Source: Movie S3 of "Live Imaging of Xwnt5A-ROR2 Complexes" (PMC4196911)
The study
The authors make fluorescently tagged Xenopus Wnt5a (Xwnt5A-EGFP) and use it with tagged ROR2 to study ligand and co-receptor in live cells of dorsal marginal zone (DMZ) explants from Xenopus embryos.

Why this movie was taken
It films the tagged co-receptor without added Xwnt5A-EGFP, for comparison with explants expressing the ligand. ROR2-mCherry (40 pg) was injected into the two dorsal blastomeres of eight-cell embryos; DMZs were explanted at stage 10.25 and filmed at stage 10.5 on a spinning disc microscope at room temperature. Red should be ROR2-mCherry. The frames also show green, which the caption does not explain; it may be the membrane marker Gap43-GFP, listed in the methods, but this is unsure. Yellow is red and green overlap. Single panel, 6 frames, about 20 s apart; the printed clock runs from 0 to about 1 min 44 s. Optical sections were 0.5 µm apart; whether frames are single sections or projections is not stated. A scale bar is drawn but its length is not given.

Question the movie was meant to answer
Where is ROR2-mCherry in these cells, how is it distributed, and does this change over the recording?

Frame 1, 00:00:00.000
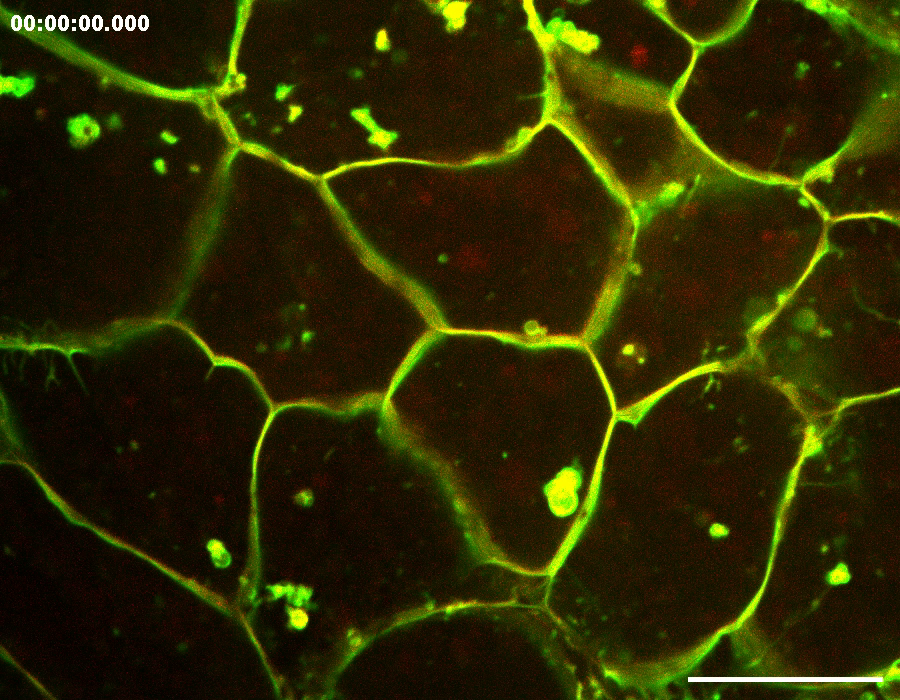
These are dorsal marginal zone cells from an early gastrula, the tissue whose mesoderm will soon crawl, intercalate and lengthen the body axis. In other work, Wnt5a helps steer such movements through β-catenin-independent signalling, with ROR2 as a receptor: a single-pass transmembrane protein whose extracellular cysteine-rich domain binds the ligand. Here the cells carry ROR2-mCherry without added Xwnt5A-EGFP, so the movie asks where the receptor sits, and whether it moves, without extra ligand. Endogenous Wnts may still be present.

At the start, the receptor has already reached the cell surface. ROR2-mCherry runs along nearly every border, closely matching the second label, probably Gap43-GFP, as expected if both occupy the plasma membrane. It lines the contacts fairly continuously rather than gathering in a few discrete patches; the broad, hazy borders are probably membranes lying obliquely to the optical plane. Neighbours touch along long contacts, and some extend fine, filopodium-like processes in which the second label dominates, so receptor there is scarce or too dim to detect.

Cell interiors are mostly dark, apart from scattered bodies bearing both labels, some ring-shaped. These could be internalised vesicles, secretory compartments or membrane folds and fragments; one frame cannot separate them. The faint mCherry-channel patches may be receptor or yolk autofluorescence.

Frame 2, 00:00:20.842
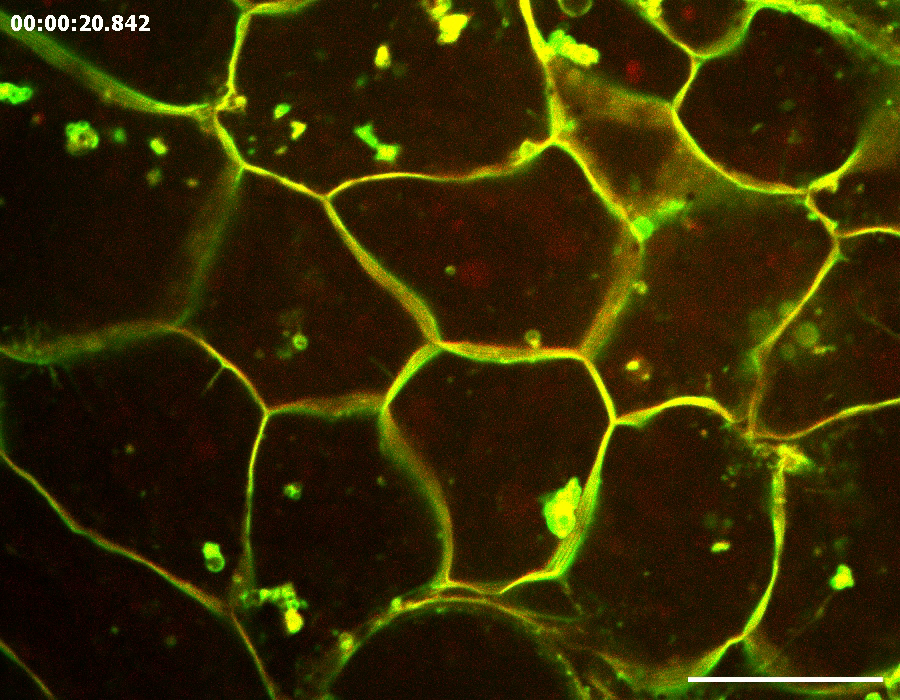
ROR2-mCherry stays at the cell surface while the cells beneath it shift. The receptor still lines the contacts continuously alongside the second label, with no obvious new clusters. Its channel is about 15–20% brighter along borders, but cell interiors brighten almost as much, so this is no sign of receptor moving between surface and interior; illumination, display or fluorophore behaviour is a likelier cause than new protein within 20 seconds.

The tissue is less still. At one multicellular corner, where hazy membrane spanned a gap, a sharply outlined contact now runs further down to a junction; above the large round cell, facing membranes now lie closer together. The cells may be closing gaps and adjusting contacts, as motile mesoderm does. However, several fine processes have faded together and the whole field has drifted, so a change in focal depth could equally expose a different level of the same contacts. Fine parallel lines fill one slanted contact, probably one membrane caught in several overlaid sections.

At another corner, a rounded swelling rich in the second label but relatively poor in ROR2 has become distinct. It could be a small bleb or the end of a protrusion.

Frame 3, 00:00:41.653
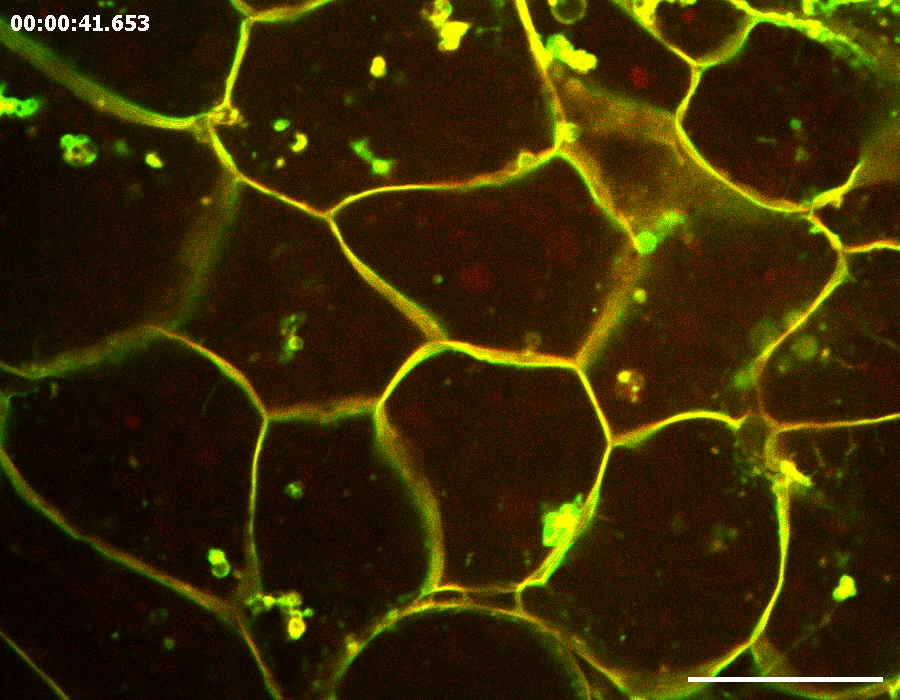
The cells are remodelling their corners while ROR2-mCherry stays spread along their membranes. At the multicellular corner with the ragged membrane cluster, borders that nearly met now flank a small, rounded, membrane-edged space, and the adjoining contact has straightened. The cells may be parting locally, or one may be pushing a protrusion into the corner. Above the large round cell, nearby membranes now also enclose a narrow space crossed by a short link. Junctions have shifted by unequal amounts, so uniform drift cannot explain everything, but a tilt or change in focal depth could still reveal spaces already present.

The receptor follows the redrawn borders without obvious new clusters, arguing against rapid redistribution during these movements. The ROR2-poor swelling persists, so it is not a momentary flicker. Within one cell, bright bodies carrying both labels lie inside a faint round compartment, as they have since the start, though its outline is now easier to see. It may be an endosome or lysosome; its persistence shows a standing compartment, not receptor uptake caught in the act.

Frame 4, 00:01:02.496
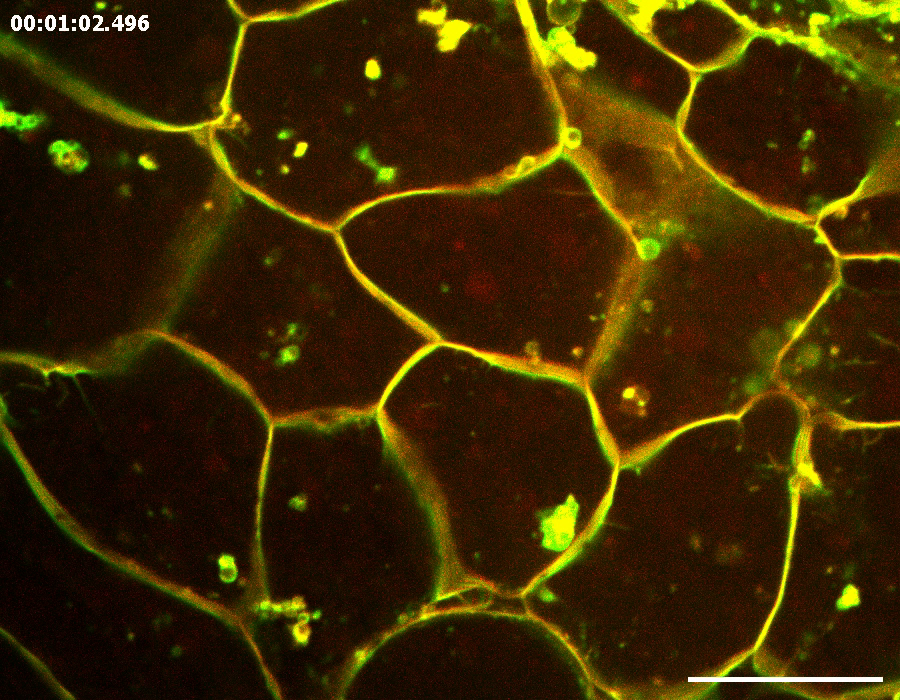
The cell below the multicellular corner now appears to push a smooth, rounded lobe between its neighbours. The small membrane-edged space of the last frame has become a dome whose interior opens into that cell, with only a short membrane stub left at its base. This favours a protrusion over my earlier suggestion of cells parting. Its smooth shape and appearance within about 20 seconds suggest a bleb or blunt lobopodium, probably driven by cytoplasmic pressure where the cortex is weak, although a focal shift could expose a lobe already there.

ROR2-mCherry lines the dome along with the second label, so the receptor is present on this newly visible surface, without an obvious cluster at its tip. The ROR2-poor swelling now shows a hollow outline, fitting a membrane-bounded bleb or vesicle. Fine processes have come back into view at a border on the opposite side of the field. Elsewhere the receptor's broad surface distribution persists. Its channel has kept brightening, but borders and interiors do so together, so nothing suggests net movement into the cells.

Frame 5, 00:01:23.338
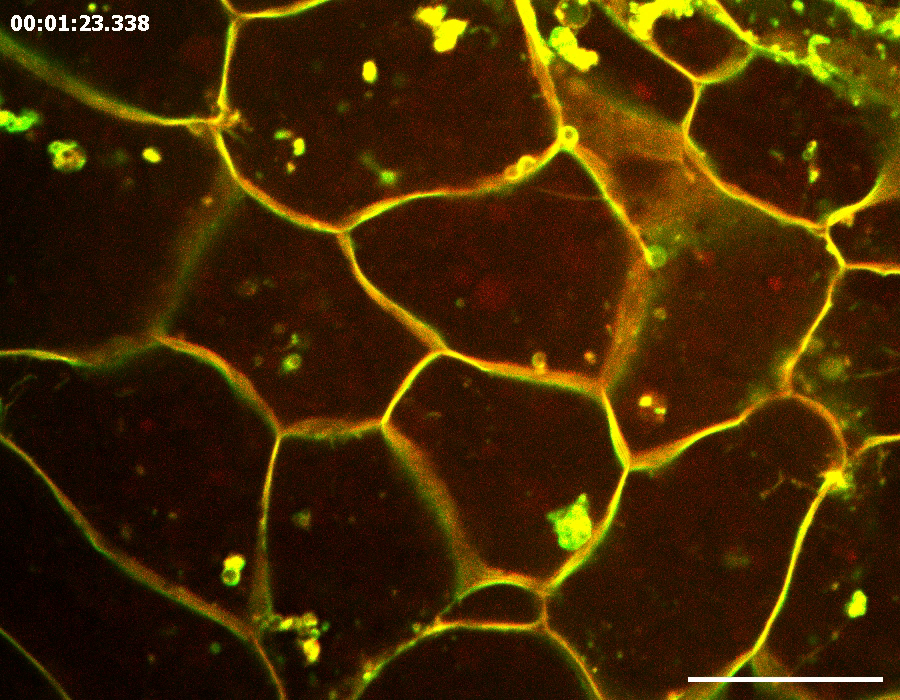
The lobe at the multicellular corner is still expanding, now mainly sideways. Its base has widened by about half as the rounded front broadened toward the neighbour on its far side, and the membrane stub at its base has gone, so lobe and cell body form one smooth outline. The bright membrane cluster at the far base has moved several times further than the field as a whole. This continued one-sided growth strengthens the case for a real protrusion, probably a blunt lobopodium or broad bleb, though changing focus may contribute. Branched fine processes beside the cluster could be retraction fibres or folded membrane.

Above the large round cell, the narrow space has widened into a closed, lens-shaped profile and lost its internal links. It may be an opening intercellular gap or a neighbour's process in cross-section.

ROR2-mCherry still lines both redrawn boundaries, with no new cluster at the lobe's front; its overall brightening continues in borders and interiors alike. The ROR2-poor swelling has dimmed in the second label but keeps its size and hollow outline, so it is a persistent body rather than a collapsing bleb, perhaps leaving focus.

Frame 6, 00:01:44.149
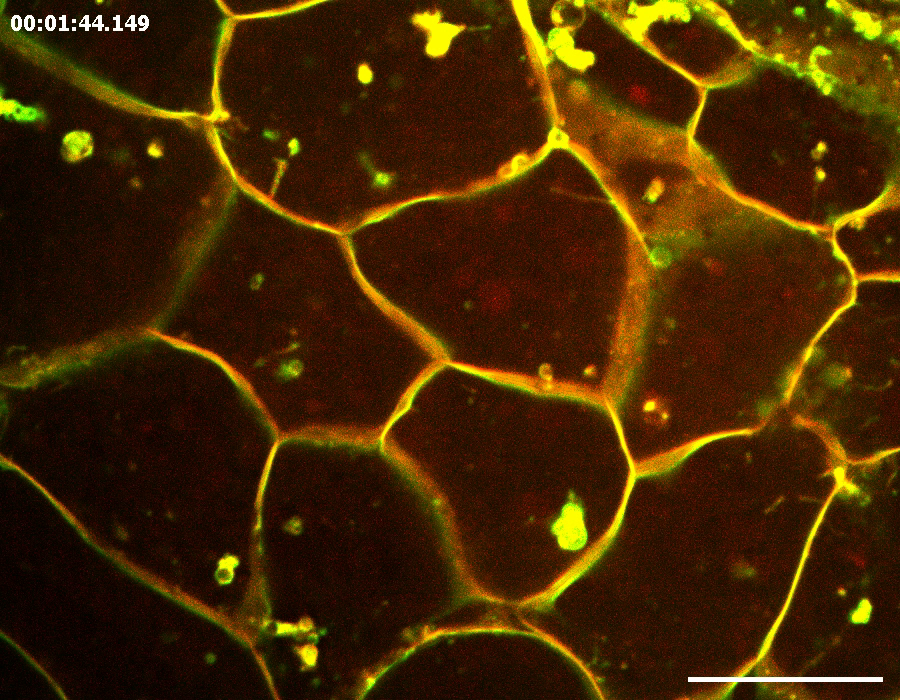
The cells reverse or tilt some of their newest contours while ROR2-mCherry stays at the surface. The lobe at the multicellular corner no longer forms a complete dome: its crown has thinned to a faint gap and its far flank is hazier, although its base is still broad. Its crown has probably begun to sink or has curved out of the imaged depth; a missing outline need not mean ruptured membrane.

Above the large round cell, the closed lens-shaped profile has gone, leaving the neighbours separated by a narrower band of hazy membrane. A gap may have closed or a process withdrawn, though refocusing could do the same. On the opposite side of the field, a contact has shifted and become oblique, while a fine process carrying both labels now projects from another border. Near the ROR2-poor swelling, which is dimmer but still round and hollow, a bright rod-like body carrying both labels has come into view; one frame cannot say whether it is an internal vesicle or a fold of membrane.

The receptor remains broadly spread along these borders, without obvious new clusters. Over about 104 seconds its channel has brightened by roughly half in borders and interiors alike, so the balance between surface and interior is nearly unchanged even as cell outlines change.

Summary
These gastrula dorsal marginal zone cells carry ROR2-mCherry on their plasma membranes and keep it there while their contacts are redrawn. Other work shows that such a receptor can bind Wnt5a and help steer β-catenin-independent cell movements; no signalling is measured here. At 0 s the receptor lines nearly all borders alongside the second label, probably Gap43-GFP. By 21 s a multicellular corner has sharpened, and at 42 s a small membrane-edged space lies there. At 62 s it has become a smooth dome continuous with the cell below, probably a bleb or blunt lobopodium, whose base widens by about half by 83 s and whose crown is open at 104 s. Above the large round cell, a narrow space widens into a closed lens by 83 s that is gone at 104 s. ROR2 lines each new outline without obvious clusters. Focal shifts could explain part of these shape changes. The mCherry channel brightens by roughly half from the first interval onward, in borders and interiors alike, while the second label along borders falls by about 15%. Bleaching of the second label is therefore the smaller part of the shift toward mCherry. A similar rise occurs in the stage-12 movie without added ligand but not in the ten-minute stage-10.5 one, so imaging or fluorophore behaviour is a likelier cause than receptor delivery.

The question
The movie largely answers this. ROR2-mCherry is mainly at the cell surface, spread fairly continuously along contacts in every frame, with a minority in scattered internal or membrane-associated bodies. The border-to-interior ratio stays nearly constant over 104 s (about 4.5 to 4.3), so no net uptake or clustering shows, but the changing brightness means receptor amount cannot be judged. The companion movies without ligand (stage 12, and ten minutes at stage 10.5) also show continuous borders, whereas with Xwnt5A-EGFP at stage 10.5 most ROR2-mCherry signal sits in discrete clusters along contacts, many overlapping the ligand. This fits later work in which ROR2 dimers form without Wnt5a but clustering requires it (PMC6821757). Six frames cannot exclude fast exchange or slow endocytosis, and display differs between movies.

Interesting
1. One cell holds a round compartment containing bright bodies, present from 0 s. Its lumen is richer in mCherry relative to the second label than the borders are throughout, and both shift together, so no maturation is seen. It could be an endolysosome, because acid dims EGFP (pKa 5.9) more than monomeric red proteins such as mRFP (pKa 4.5; PMC4207750). Low confidence. Test: Rab7 or LAMP1 markers, surface-labelled ROR2 and bafilomycin.

2. A rounded swelling, distinct from 21 s and dimmer but still hollow and the same size at 104 s, carries little ROR2 relative to the second label. The receptor might be excluded from some blebs or vesicles, whereas the large lobe includes it. Moderate confidence in the difference, low in its cause. Test: z-stacks with a second membrane dye, swapped fluorophores and an actin reporter.

3. The lobe rises within about 20–40 s and is still present, with an open crown, at 104 s; the lens-shaped space opens and closes over about 60–80 s. These cells may probe and reseal corners quickly. Moderate-to-low confidence, given focal shifts. Test: fast volumetric imaging with a labelled intercellular fluid, with and without blebbistatin or ROR2 knockdown.

